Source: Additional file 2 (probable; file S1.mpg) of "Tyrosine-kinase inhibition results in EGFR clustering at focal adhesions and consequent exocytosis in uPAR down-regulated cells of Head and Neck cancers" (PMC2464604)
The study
The authors use cultured head and neck cancer lines to ask how lowering the urokinase receptor uPAR relates to the response to gefitinib, an inhibitor of the EGF receptor (EGFR) tyrosine kinase.

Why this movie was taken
To follow living cells under the drug. The cells are probably ACCS-AS (ACCS, described as adenoid cystic carcinoma, stably transfected with uPAR antisense); if it is Additional file 4, they are NA-SCC tongue squamous carcinoma cells. They were plated overnight without serum on uncoated dishes, washed, and given fresh serum-free medium; 3.75 µM gefitinib was added and filming started. Single-panel phase contrast at 37°C, greyscale, no fluorescent marker. Interval is 2 min if Additional file 2, 5 min if Additional file 3, not stated for 4. No clock or scale bar.

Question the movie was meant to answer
Does the appearance or behaviour of the cells change after gefitinib is added, and if so how and when?

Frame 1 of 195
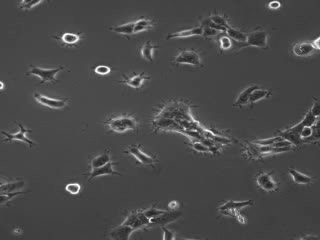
These carcinoma cells crawl and hold on to one another using actin-driven protrusions, integrin adhesions to the dish and cell-cell junctions. In other epithelial cancers, EGFR feeds ERK and PI3K-Akt signalling, which supports protrusion and survival, while uPAR focuses urokinase at the surface and cooperates with integrins and EGFR; in colon cancer cells, uPAR antisense alone lowers ERK signalling [PMC2394266]. If these are ACCS-AS cells, antisense has already lowered uPAR; later profiling of an ACCS stock matched T24 bladder carcinoma [PMC2698276], so their salivary origin is doubtful. Gefitinib blocks the EGFR kinase; without serum, any remaining EGFR drive probably comes from ligands the cells make themselves, or from adhesion. The test is whether losing that drive changes their shape, movement, contacts or survival.

At the start most cells are attached and appear alive, as single cells, pairs and cohesive islands. Many bear fine dark spikes, either filopodia or retraction fibres, which one frame cannot separate. Some look polarised: a half-moon cell has a broad, spiky convex edge opposite a smooth, straight one, and the central group fans into a spiky, thin margin with a narrow stream of cells behind, suggesting collective migration. A few cells are round and phase-bright, so they are thick and weakly spread; they could be mitotic, poorly attached or dying. The lower-right cell already has a bubbly lobe beside its long arm, so some injury or debris is present from the outset. Because the drug is already present, this is an early reference rather than an untreated baseline.

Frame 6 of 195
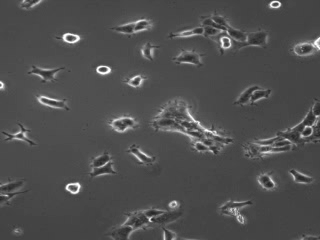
Several single cells are pulling in their fine edges and becoming more compact, while their bodies stay in place. By frame 6, the small spiky cell above the central group has lost or shortened most of its spikes and become more phase-bright, so thicker. The broad cell left of that group also tightens, and a nearly round cell loses spikes on one side. Probably actin in these processes is disassembling or being drawn back by myosin as their tip adhesions let go.

The response is uneven: the half-moon cell keeps clear spikes, and the islands stay joined. A slight focus change could exaggerate the spike loss, but not easily the small cell's change in outline. Frames 2–5 repeat a single exposure, so frame 6 is only the third distinct image: about 4 min into filming at 2-min intervals, or 10 min at 5-min intervals. Falling EGFR signalling could weaken protrusion this quickly, but washing and fresh medium could do the same. Apart from the lower-right cell's bubbly lobe, which was there at the start, no cell shows clear signs of dying.

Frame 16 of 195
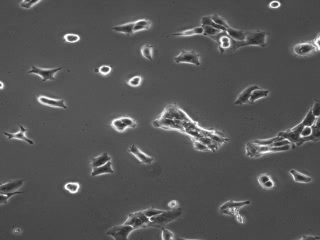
The cells across the field are now withdrawing their protrusive edges, islands as well as single cells. The central group shows it best: its thin, spiky fan is still broad at frame 6, is clearly drawn in at the next exposure (frame 11), then tightens further into a smoother, phase-bright rim by frame 16, so the margin has thickened. The facing end of the right-hand island also pulls in. Actin assembly at the edge has probably fallen behind myosin contraction, and the outermost adhesions are releasing. Cell bodies stay put and islands remain joined, so inner adhesions and junctions still hold.

The small spiky cell, already compacting at frame 6, loses its remaining side spikes and rounds up from frame 11. The half-moon cell now shortens its spikes too.

Such near-synchrony, within two exposure intervals, points to a shared cause. Loss of EGFR drive fits, but medium change, temperature or delayed stress could contribute without an untreated control; refocusing may sharpen the rims but cannot explain the smaller outlines. Retraction alone does not show death.

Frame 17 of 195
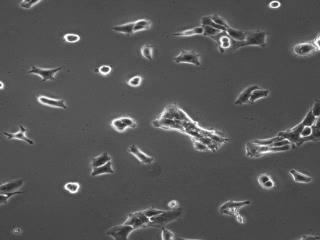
Nothing can be learned here about how fast the cells are moving, because frame 17 repeats the exposure shown at frame 16; the absence of change is not biological stability. No pause, plateau or loss of protrusive activity can be inferred from it.

The held image does show the mechanical state the cells have reached. The star-shaped cell keeps its arms, the neighbouring two-cell pair keeps its shared border, and the central group has a drawn-in margin. The edges of the star-shaped cell and the pair curve inward between pointed corners, as expected when contractile actomyosin pulls against the remaining integrin anchors. Apart from the bubbly lobe on the lower-right cell, no cell looks blebbed or broken up.

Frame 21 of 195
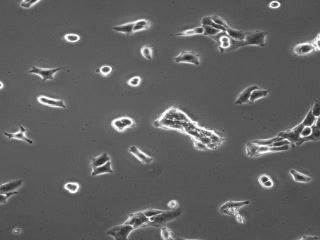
The central group is still contracting, so retraction continues into the next exposure. Its former fan draws in further and loses the last thin, ragged fringe, leaving a smooth, phase-bright rim. The opposite end of the group shortens too. Retraction at both ends, with the middle staying put, looks like contraction of the whole group rather than migration; junctions probably let its cells pull as one unit while peripheral adhesions release.

Smaller changes fit this: the teardrop cell loses its remaining short spikes, and the pointed cell of the upper island shortens its thin tail. The star-shaped cell and the right-hand island hardly change, so their adhesions probably still resist the tension.

With no compensating protrusion visible, reduced EGFR drive to actin assembly remains plausible, though serum-free handling could contribute. The cells stay attached, and apart from the lower-right cell, bubbly since the start, none shows clear blebbing or fragmentation, so this is mostly shape loss without evident death.

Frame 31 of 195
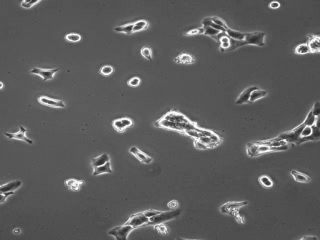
A few cells now go beyond shape loss into what looks like surface blebbing, the first new change here that suggests injury. The half-moon cell thickens at its centre by frame 26, with its corners still anchored. At the next exposure (frame 31) those corners have given way, and it has collapsed into a compact, knobbly, phase-bright body. The round cell below the two-cell pair turns lumpy from about frame 26, and the cell under the lower island balls up similarly. The flatter cell of the top-right pair also contracts and roughens at frame 26, while one cell inside the right-hand island becomes knobbly although the island keeps its outline.

Mitotic rounding would probably give a smoother outline. Strong cortical contraction is probably lifting membrane off its actin cortex; in apoptosis, caspase-activated ROCK1 drives this [PMC8087448], but blebbing can be reversible [PMC10329692] and no death marker is present.

The upper island's pointed cell withdraws its tail and rounds while still attached, whereas the star-shaped cells and two-cell pair hold, so vulnerability differs between cells.

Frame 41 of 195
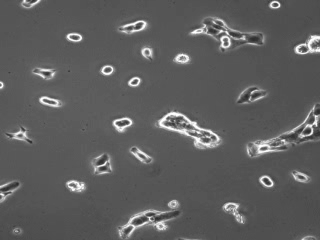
Retraction is now reaching cells that had held on, including cells inside islands. The outer cell at one end of the lower island stays broad and anchored until about frame 39, then pulls in sharply by frame 41, becoming narrower and phase-bright-edged while still joined to its neighbour. So its outer adhesions probably failed before its junctions did. The upper star-shaped cell shortens its arms, and the upper pair draws in its tail, whereas the other star-shaped cell, the two-cell pair and the right-hand island largely hold. Adhesion strength probably sets when each cell yields.

The half-moon cell shrinks further but loses many of its knobs and does not break up. That weakens the earlier hint of death: the knobs may have been reversible blebs or membrane bunched by retraction. The cell below the two-cell pair stays lumpy, and the lower-right cell draws in its long arm beside a still-bubbly lobe, so those two remain the better candidates for injury. Continued loss of EGFR drive fits, but serum-free stress remains possible.

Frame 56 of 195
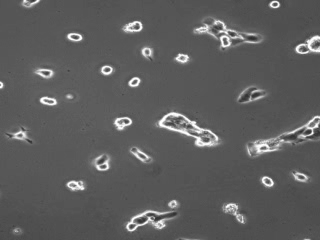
Adhesions to the dish are now failing one cell at a time, and each failure is abrupt, completed between one exposure and the next. In the two-cell pair, both cells keep their pointed corners until about frame 49. The lower one then lets go and rounds by frame 51, and its partner has drawn in too by frame 56. The outer cell of the lower island balls up by frame 46. The spread cells at the left edge of the field pull in by frame 51 and are out of view by frame 56, either fully withdrawn or detached. Such holding followed by sudden collapse suggests load sharing: as some integrin anchors break under myosin tension, the rest carry more force and give way together.

Rounded cells stay against their neighbours, so junctions are outlasting dish adhesions. The right-hand island withdraws its upper arm, cells in the upper island become more compact, and the upper star-shaped cell shrinks to a teardrop. The other star-shaped cell keeps its arm tips anchored, but its body rounds and its arms thin.

Injury looks likelier in the lower-right cell, whose main body is now bubbly all over; the upper pair is lumpy, and the broad cell left of the central group gains a knobbly lobe. Most rounded cells remain smooth and attached, so rounding still doesn't equal death, or prove EGFR loss as the cause.

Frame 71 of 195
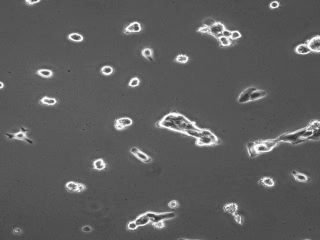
The islands are now losing their most spread outer cells, again through a few abrupt releases. The upper island's long outer cell narrows by frame 61, shortens sharply by frame 66, then balls up against its neighbours by frame 71. It is pulled inward without separating, so its junctions probably outlast its outer integrin anchors, as in the lower island. In the two-cell pair, the upper partner gives way by frame 61, leaving one compact mass by frame 66.

The right-hand island thins to a narrow neck near its free end, while its upper arm turns knobbly. A previously smooth oval cell near the lower-right cell also becomes ragged, the elongated cell above the remaining star-shaped one grows its first knobs by frame 66, and the broad cell left of the central group enlarges its knobbly lobe. These changes suggest blebbing and possible injury, but the upper pair becomes less lumpy, so its earlier irregularity is weaker evidence of death.

The star-shaped cell keeps its anchored, thinned arms, and the flat pair above the right-hand island holds, showing persistent differences in adhesion or drug sensitivity. No clear respreading is visible, compatible with sustained EGFR inhibition or serum-free stress.

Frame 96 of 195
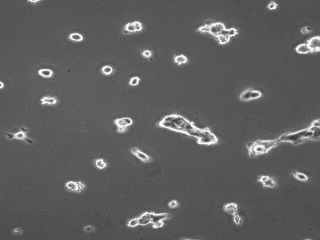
Surface blebbing is now spreading through cells that had already rounded, so the population is moving from shape loss toward probable injury. The lone top-right round cell roughens from about frame 76 and is knobbly by frame 86, while the cell above the star-shaped one becomes more ragged. The former half-moon cell, below the upper island, keeps its uneven surface. The cell near the lower-right pair becomes lobed by frame 91, and the lower island turns knobbly as its long arm shortens. The knobs persist across several exposures in many of these cells, suggesting sustained cortical contraction with membrane lifting off weakened cortex; this fits apoptosis, but no marker confirms it. The upper pair is lumpy again.

The teardrop cell loses its last anchored tail and rounds by frame 81. The flat pair above the right-hand island finally yields, but gradually: its pointed ends draw in from about frame 76, suggesting progressive anchor loss rather than abrupt failure. The star-shaped cell still keeps its arm tips, and several rounded cells remain smooth, so outcomes stay uneven. A knobbly body drifts in near the top-right pair from frame 86, possibly a detached cell, though no cell in view is seen leaving during this interval.

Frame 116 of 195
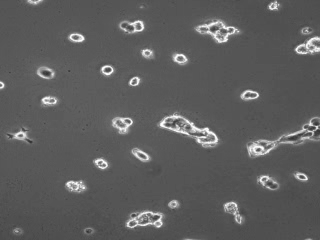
Several cells now change from small knobs to broad, smooth, grey lobes, which suggests that they are swelling and losing control of their volume. One of the upper pair rounds out and greys by about frame 106, and the cell near the lower-right pair forms similar lobes. Smooth bubbles rise from the right-hand island's upper arm from about frame 101. The left oval cell, formerly the upper star-shaped one, swells by about 60% in outline area between frames 96 and 116 and dims, with a pale cap bulging from one side of a darker body. Lower phase contrast fits diluted cytoplasm or a thinner cell. Water entry through a failing membrane, as in late apoptosis or necrosis, is plausible, but large blebs in living cells can look alike.

Not all cells worsen. The former half-moon cell below the upper island smooths by frame 101, so its knobs were not permanent. Faint veils beside it, beside the small neighbouring cell and at the central group's lower end could be blebs or slight respreading.

The lower island's long arm withdraws by about frame 101. The star-shaped cell still keeps its arm tips, so adhesion remains uneven.

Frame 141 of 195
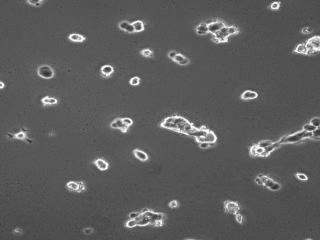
Swelling spreads to more cells as smooth blebs, while the left oval cell, the first to swell, reaches a plateau. That cell keeps rounding and loses most of its bright rim, but its outline stops growing from about frame 126. It becomes a dim disc in which a pale cap is still marked off from a darker body, so a giant persistent bleb or large fluid compartment is as plausible as uniform swelling through a failing membrane; no dye separates them.

Frame 116 left open whether the faint veils were respreading. In the cell below the upper island they now look like blebs: smooth, rounded lobes grow from opposite ends from about frame 121, around an intact-looking body. The veil at the central group's lower end becomes similar dark lobes. Pressure is probably pushing membrane out where its actin cortex has weakened.

The broad cell left of the central group converts its knobs to smooth dim lobes. Islands are also affected: the upper island's outer cell becomes lobed, the lower island's edge gains lobes and knobs, and the top-right group is densely knobbly by frame 141. The right-hand island's free end draws in further. Yet the lone top-right cell becomes smoother and the star-shaped cell keeps its arm tips, so blebbing alone still doesn't establish death.

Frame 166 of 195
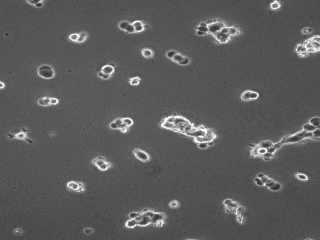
Large, smooth blebs are now forming on cells that had stayed compact, so loss of cortical control is spreading. The cell above the star-shaped one swells at one end from about frame 156, the oval cell below and left of the upper pair pushes out a dim side lobe by frame 161, and the round cell right of the left swollen cell, smooth until now, pushes out lobes from about frame 146. The former two-cell pair, compact since frame 66, also becomes lobed from about frame 151. Most keep a brighter, compact body beside a dim lobe, suggesting fluid cytoplasm is being pushed out where membrane has parted from its actin cortex.

In other cells, ordinary blebs usually retract within 1–2 min as the cortex rebuilds beneath them [PMC4632591]. Here the lobes on the cell below the upper island have persisted and enlarged over nine exposures (about 18 min at 2-min intervals), which favours failed cortical repair and probable injury.

The central group's smooth lower rim frays into knobs from about frame 153, while its opposite end holds. The lower-right cell begins to trade its bubbles for smooth lobes. The left swollen cell no longer clearly enlarges, and the small cell below the upper pair becomes smooth and round. The star-shaped cell still keeps its arm tips; death and its cause remain unproven.

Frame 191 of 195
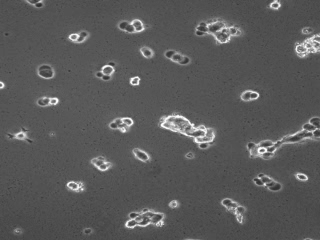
Small knobs are giving way to larger, smoother lobes in several cells, so cortical failure continues while cell bodies stay in place, but the pace is dropping: by the last few exposures very little of the field is still changing. The right-hand island's ragged free end forms a dark, rounded lobe by about frame 181, and the lower-right pair loses much of its knobbly surface to smooth lobes. The dim side of the oval cell below and left of the upper pair becomes two distinct lobes by about frame 179. The cell right of the left swollen cell gains rounder, more separate blebs. Pressure is probably pushing fluid into membrane that has lost its cortical support, and small blebs may be merging.

The left swollen cell, the star-shaped cell and the central group's main outline barely change, so neither swelling nor retraction is advancing everywhere. No clear respreading appears. Because each exposure is held for about five frames, the record so far spans about 78 min at 2-min intervals, or about 195 min at 5-min intervals. Over that time cells retracted first, then rounded and blebbed, unevenly. Probable injury after gefitinib fits, but without an untreated control or a death marker, neither EGFR loss as the cause nor apoptosis is established.

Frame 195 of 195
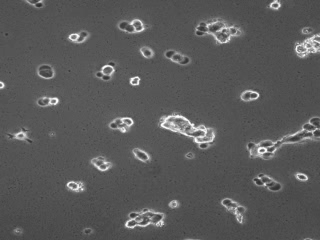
The cells show no new behaviour here because frames 191–195 repeat one exposure, so their stillness says nothing about whether the cortex, actomyosin or energy supply is still active. Blebs that came and went over seconds or minutes could not be seen in it.

The held image does show the end state. Smooth lobes remain on the lower-right pair, on the right-hand island's free end and around the round cell below the upper pair. Many lobes had already persisted through several exposures, longer than the 1–2 min in which blebs retract in other living cells [PMC4632591]. That persistence, not the stillness of these last frames, suggests poor cortical repair; it does not prove death.

The star-shaped cell keeps its thinned arms around a rounded body and the islands remain joined, so some adhesions and junctions outlast the general loss of shape. The cells' response is therefore retraction, then rounding and persistent blebbing, with no clear recovery, compatible with gefitinib injury but not separable here from serum-free stress.

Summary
These carcinoma cells keep their shape by balancing actin-driven protrusion and integrin anchorage against myosin tension, while junctions bind the islands. Over the movie protrusion and anchorage lost out. The 195 frames hold only 40 distinct exposures, each later one held for about five frames; times here assume 2 min between exposures, and would be 2.5 times longer at 5 min. Spikes and thin margins withdrew mainly over about 4–10 min (frames 6–21), nearly together across the field, so a shared cause is likely. From about 12 to 48 min (frames 26–116), spread cells rounded one by one, often between one exposure and the next, as their outer adhesions probably gave way; island cells were pulled in against their neighbours. One cell was bubbly from the start; new knobbly blebbing appeared in a few cells by 12–14 min (frames 26–31) and became widespread by about 28–40 min (frames 66–96). The cells' total footprint shrank by roughly a third to two-fifths to a minimum near frame 100, then partly regrew as broad, smooth, dim lobes replaced many knobs from about 42 min (frame 101). One cell swelled into a dim disc with a pale cap and a darker body. Together these suggest failing cortex and volume control. By about 78 min (frames 191–195) most bodies were still in place, compact or lobed, with no clear respreading or division.

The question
Partly answered. Yes, appearance and behaviour change while gefitinib is present: cells lose protrusions within minutes (frames 6–21), round and detach their edges progressively (frames 26–116), then bleb and form persistent lobes (clear in frames 141 and 191). They show little net migration and no clear recovery. The response is uneven: one star-shaped cell keeps its arm tips throughout, although its body rounds and its arms thin. The movie does not establish that gefitinib causes this, because filming began with the drug present, cells had just been washed into serum-free medium, and no untreated control is shown; the paper's other two available movies also appear to show treated cells. Probable injury is visible, but death and its type are not. Uncertain file identity leaves cell line and absolute times provisional, and a later study found an ACCS stock to be T24 bladder carcinoma [PMC2698276].

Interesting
1. Persistent smooth lobes, with few cells breaking up. Some lobes lasted more than 20 min at 2-min intervals, against the 1–2 min in which blebs usually retract [PMC4632591]. The paper's captions call such structures vacuole-like, but most here project beyond the cell body, like blebs. This could mean lytic or oncotic injury, or late apoptosis with secondary swelling, rather than classic apoptotic fragmentation. Persistence: confident; mechanism: low confidence. Test with annexin V, a membrane-impermeant dye, a caspase reporter, and caspase or ROCK inhibitors.

2. Islands shorten but stay joined after their outer edges release. Junctions may outlast integrin anchors, perhaps especially if uPAR is low. Pattern: fairly confident; uPAR link: a guess. Test by imaging E-cadherin and paxillin with traction-force microscopy, with and without uPAR antisense, and on fibronectin or vitronectin.

3. One star-shaped cell keeps its arm tips anchored, its span shrinking only by about a fifth, while the other shrinks to a teardrop and then swells. It could be strongly anchored or drug-tolerant, but thin arms left around a rounded body could also be passive remnants of an inert cell. Difference: confident; cause: unknown. Test with viability dyes, live ERK reporters, drug washout, and vehicle-treated controls filmed beforehand.

